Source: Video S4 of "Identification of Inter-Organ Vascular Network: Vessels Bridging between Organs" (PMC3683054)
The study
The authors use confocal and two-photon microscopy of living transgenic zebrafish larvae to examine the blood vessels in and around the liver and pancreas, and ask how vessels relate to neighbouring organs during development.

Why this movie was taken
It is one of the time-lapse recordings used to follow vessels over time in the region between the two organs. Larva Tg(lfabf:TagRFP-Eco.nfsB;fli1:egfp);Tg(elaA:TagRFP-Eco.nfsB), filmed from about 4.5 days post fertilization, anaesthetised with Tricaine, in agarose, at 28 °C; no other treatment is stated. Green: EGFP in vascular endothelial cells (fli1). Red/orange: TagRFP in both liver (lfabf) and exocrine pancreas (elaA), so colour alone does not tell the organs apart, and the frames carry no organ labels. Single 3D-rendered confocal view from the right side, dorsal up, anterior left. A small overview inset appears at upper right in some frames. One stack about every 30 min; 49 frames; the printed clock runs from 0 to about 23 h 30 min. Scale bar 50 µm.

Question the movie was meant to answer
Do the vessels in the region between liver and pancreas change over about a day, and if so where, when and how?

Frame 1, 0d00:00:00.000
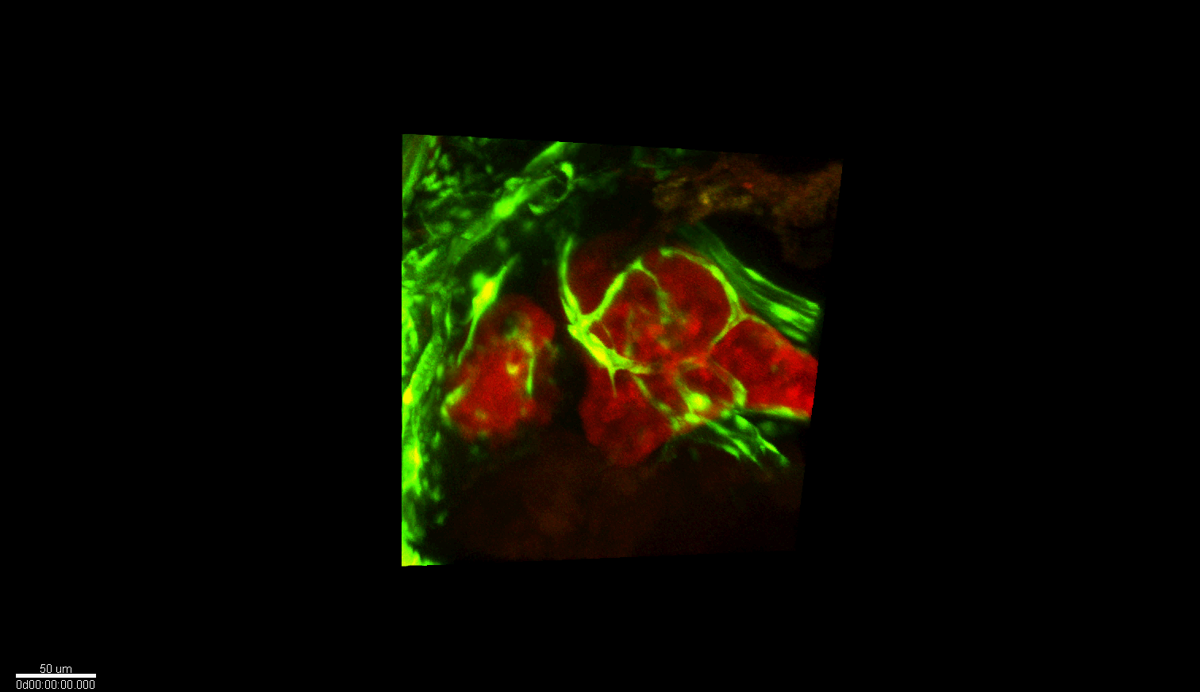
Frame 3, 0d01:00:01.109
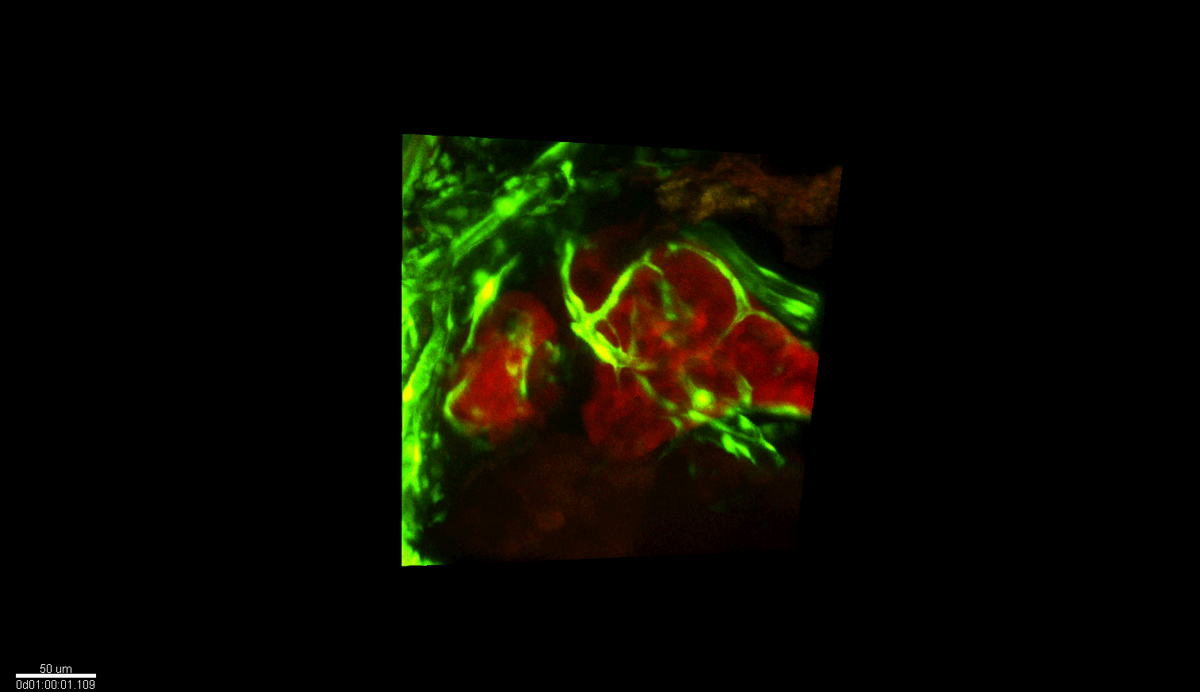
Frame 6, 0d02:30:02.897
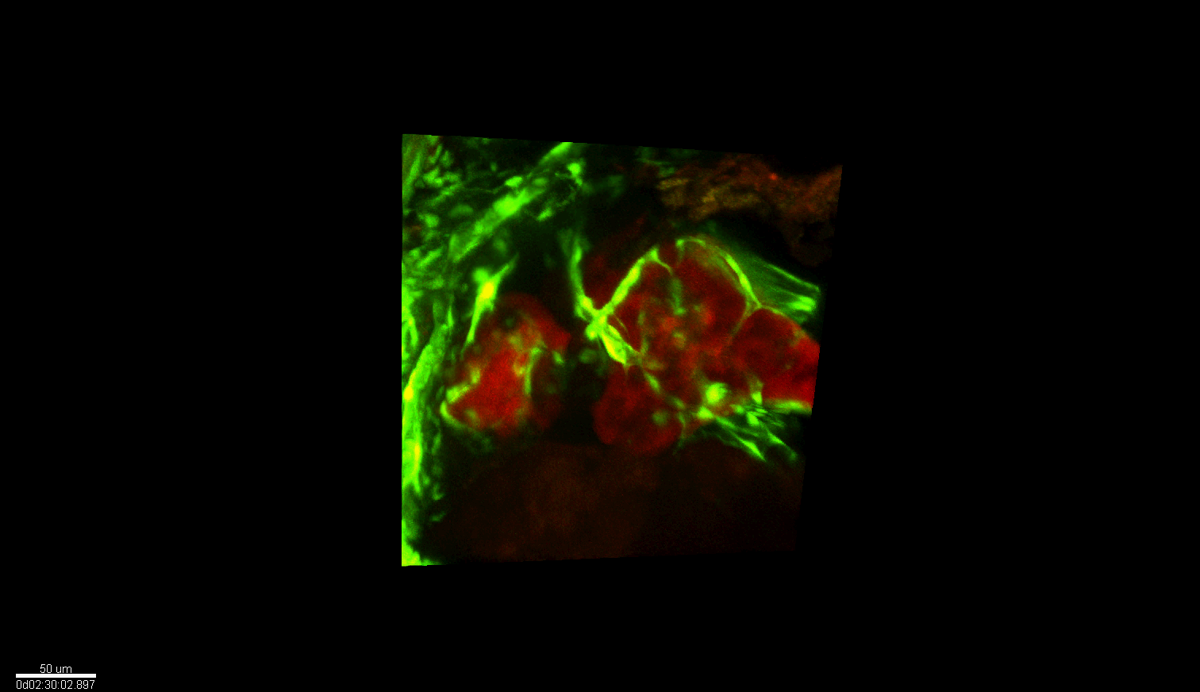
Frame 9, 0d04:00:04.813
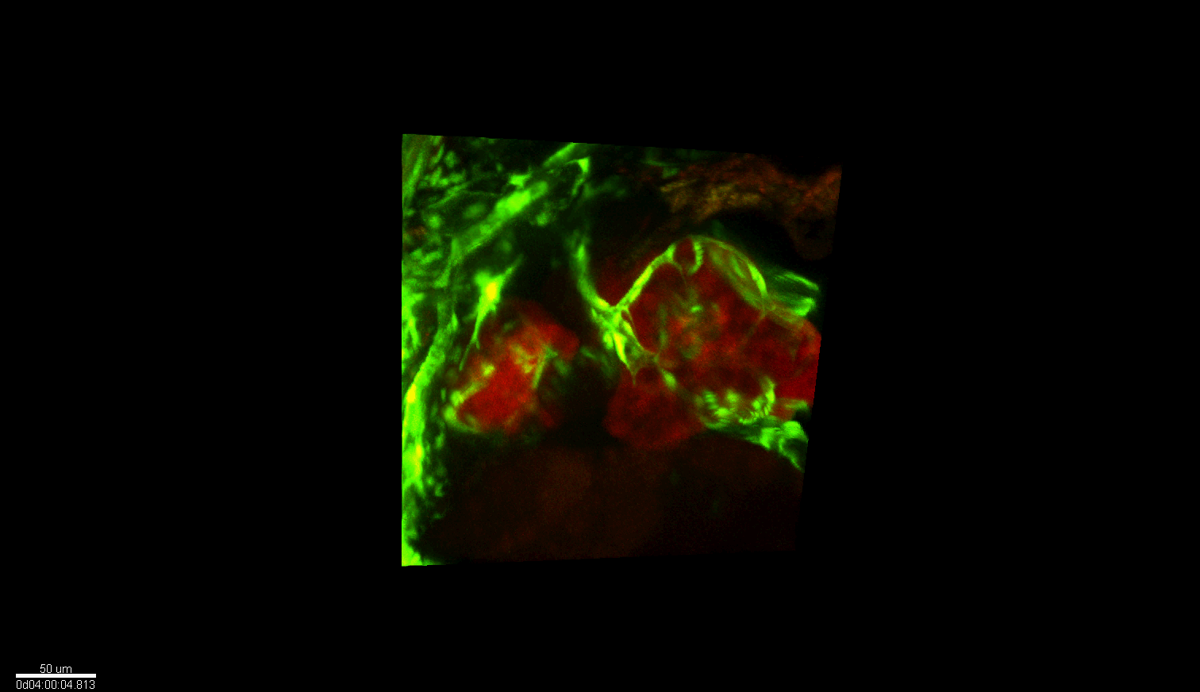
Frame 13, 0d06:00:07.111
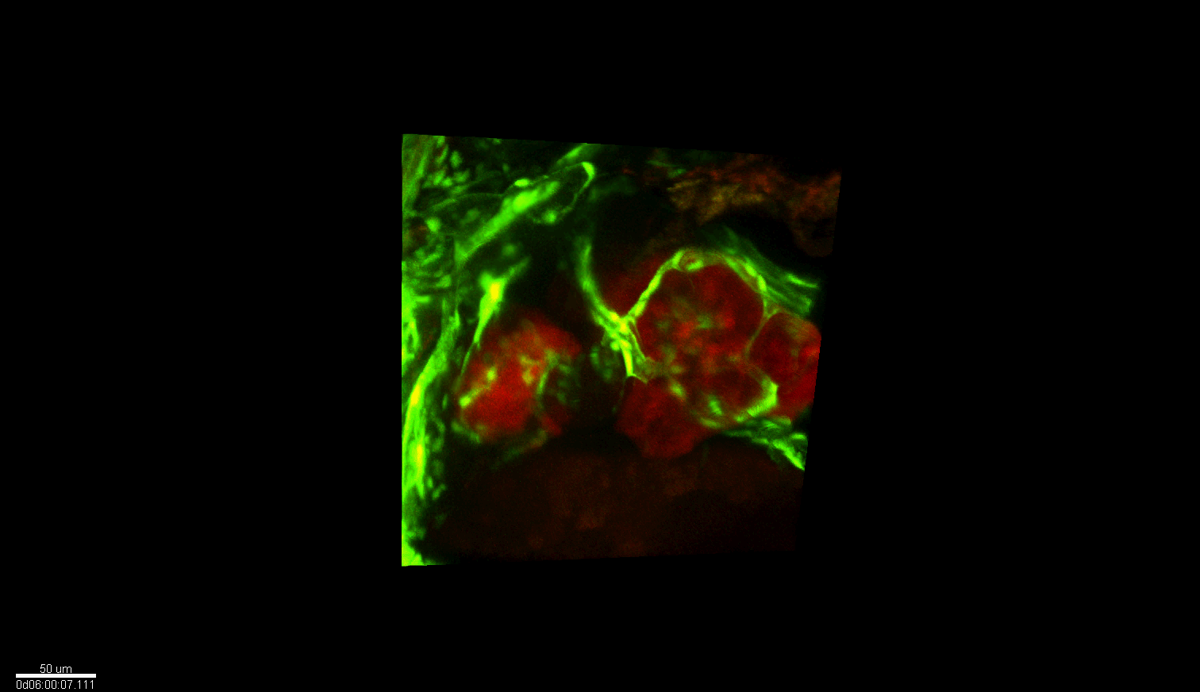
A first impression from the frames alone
The junction vessel changes from a nearly straight oblique bundle into a concave arc moulded to the body. In frame 1 the thick junction runs nearly straight toward the ventral lobe. From about frame 25 it bows, and by frames 38 to 49 it follows the round body as a smooth concave curve. The notes follow the new bridge but do not treat this bending of an existing vessel. Inference: an expanding body, possibly gallbladder, may push and stretch the vessel, so part of the apparent ring would be an old vessel reshaped instead of new growth. Rotation of the organs could also change the projected curve.

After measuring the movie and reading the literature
Vessel bends around a swelling, gallbladder-like body
In one zebrafish larva filmed for a day, the side of a straight vessel junction at the front of the pancreas that faces a swelling round body, probably the gallbladder, became a concave arc, so part of the final vessel ring was already there at the start; whether the body pushed it into shape was not tested.

This is one larva (1 of 1 in which the vessel can be followed), seen in one rendered view. At about 4.5 days a thick vessel bundle at the front of the pancreas, below the V where two dorsal arms meet, runs straight and obliquely toward the ventral lobe. A narrow dark gap separates it from the liver. A day later a round unlabelled body about 53 µm across lies there, and the bundle's body-facing side is a smooth concave arc.

The arc is well above tracing error when measured from the liver-side corner to the lower tip: sagitta over chord rises from 0.02 to 0.25 by frame 21 and 0.32 at the end, while the neighbouring dorsal arm stays straight. The body-facing edge, measured separately, changes from 0.05 to 0.29, though noisily. Bending starts around 3-7 h, earlier than the first reader thought. Drift and saturation are negligible.

A stricter test narrowed the claim. Anchored at the crotch of the V, the limb lengthens only from 36 to 46 µm, and its path, which tends to follow the pancreas-side strand, shows no lasting arc. Most of the extra projected length arises because the junction itself opens, from 11 to 34 µm between liver-side corner and crotch. So the V turns into a broad roof and its inner side curves; a single vessel is not shown to double in length. Whether the inner strand consists of the original cells is unknown.

The body is very probably the gallbladder: Fig S1 labels it in this place, growing between 4 and 6 days. It widens in the same hours as the bending, and the late arc is nearly concentric with it. Pushing remains inference. Changes in the two quantities do not correlate from step to step, the body hardly grows after frame 21 although the vessel path keeps lengthening, and no stacks or perturbation exist. Growth and rearrangement of strands is a serious rival, and rotation in depth is not excluded.

No other movie can test the vessel. Video S3 shows a matching tissue change, a dark space and a concave pancreatic edge, and Fig 4 shows a similar arched end shape at 6 days.

The paper describes the movie as V3LP sprouting into liver. Fig 5B prints the straight and arched stages, with arrows on the bridge alone. What is left as new is modest: the final ring is partly an existing junction, opened and curved, plus a new bridge and a faint late ventral strand. I found no paper describing this, but vessels conforming to a growing neighbour are ordinary.

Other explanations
1. Growth and rearrangement at the junction, with an inner strand separating and following the body surface, little push. For: crotch-anchored trace shows no arc; junction opens; strands separate; filopodia at the tip; length rises after body widening stops. Against: the body-facing edge starts bending early, in the main widening period. About 28%.
2. Rotation in depth of an already curved structure. For: one fixed rendered view; chord angle 44 to 60 and back to about 50 degrees. Against: outer landmarks drift under 3 µm, neighbouring arm stays straight, late concentric fit. About 13%.
3. Pancreas retraction drags the vessel. For: pancreas shifts right as the gap opens. Against: does not by itself give a concave arc fitting a round body. About 3%.
4. Drift, saturation or splice artefact: under 1%.

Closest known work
Nearest, opened: PMC3683054 (source paper): same movie, vessel and end shape, printed in Fig 5B. New here: that the pre-existing junction opens and its body-facing side curves, with timing and numbers, in one larva.
PMC4689221 (opened by keyword): origin of subintestinal vessels of gut, liver and pancreas by angioblast migration; same vascular bed; retrieved passages do not treat organ-driven bending.
PMC3375260 (opened by keyword): gallbladder distinct by 80 hpf; no vessels in the retrieved passages.
PMC13511000 (not opened, abstract): SIA connections to dorsal aorta, by migration and sprouting.
PMC7291788 (not opened, abstract): blood-flow forces, a different force.
Searches found no direct match. Vessels conforming to growing neighbours is ordinary general knowledge.

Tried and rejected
Twofold elongation of one segment: dropped after the crotch-anchored trace (36 to 46 µm). Wedge-floor width: rose 11 to 20 µm where found but failed in most frames after f21, not used. Lead/lag from first differences: no usable signal. Vessel width as a stretch readout: rejected, the bundle resolves into strands. Inscribed circle in Video S3 fell on empty background. Yolk and pigment phase correlation unreliable; a check failed with an error.

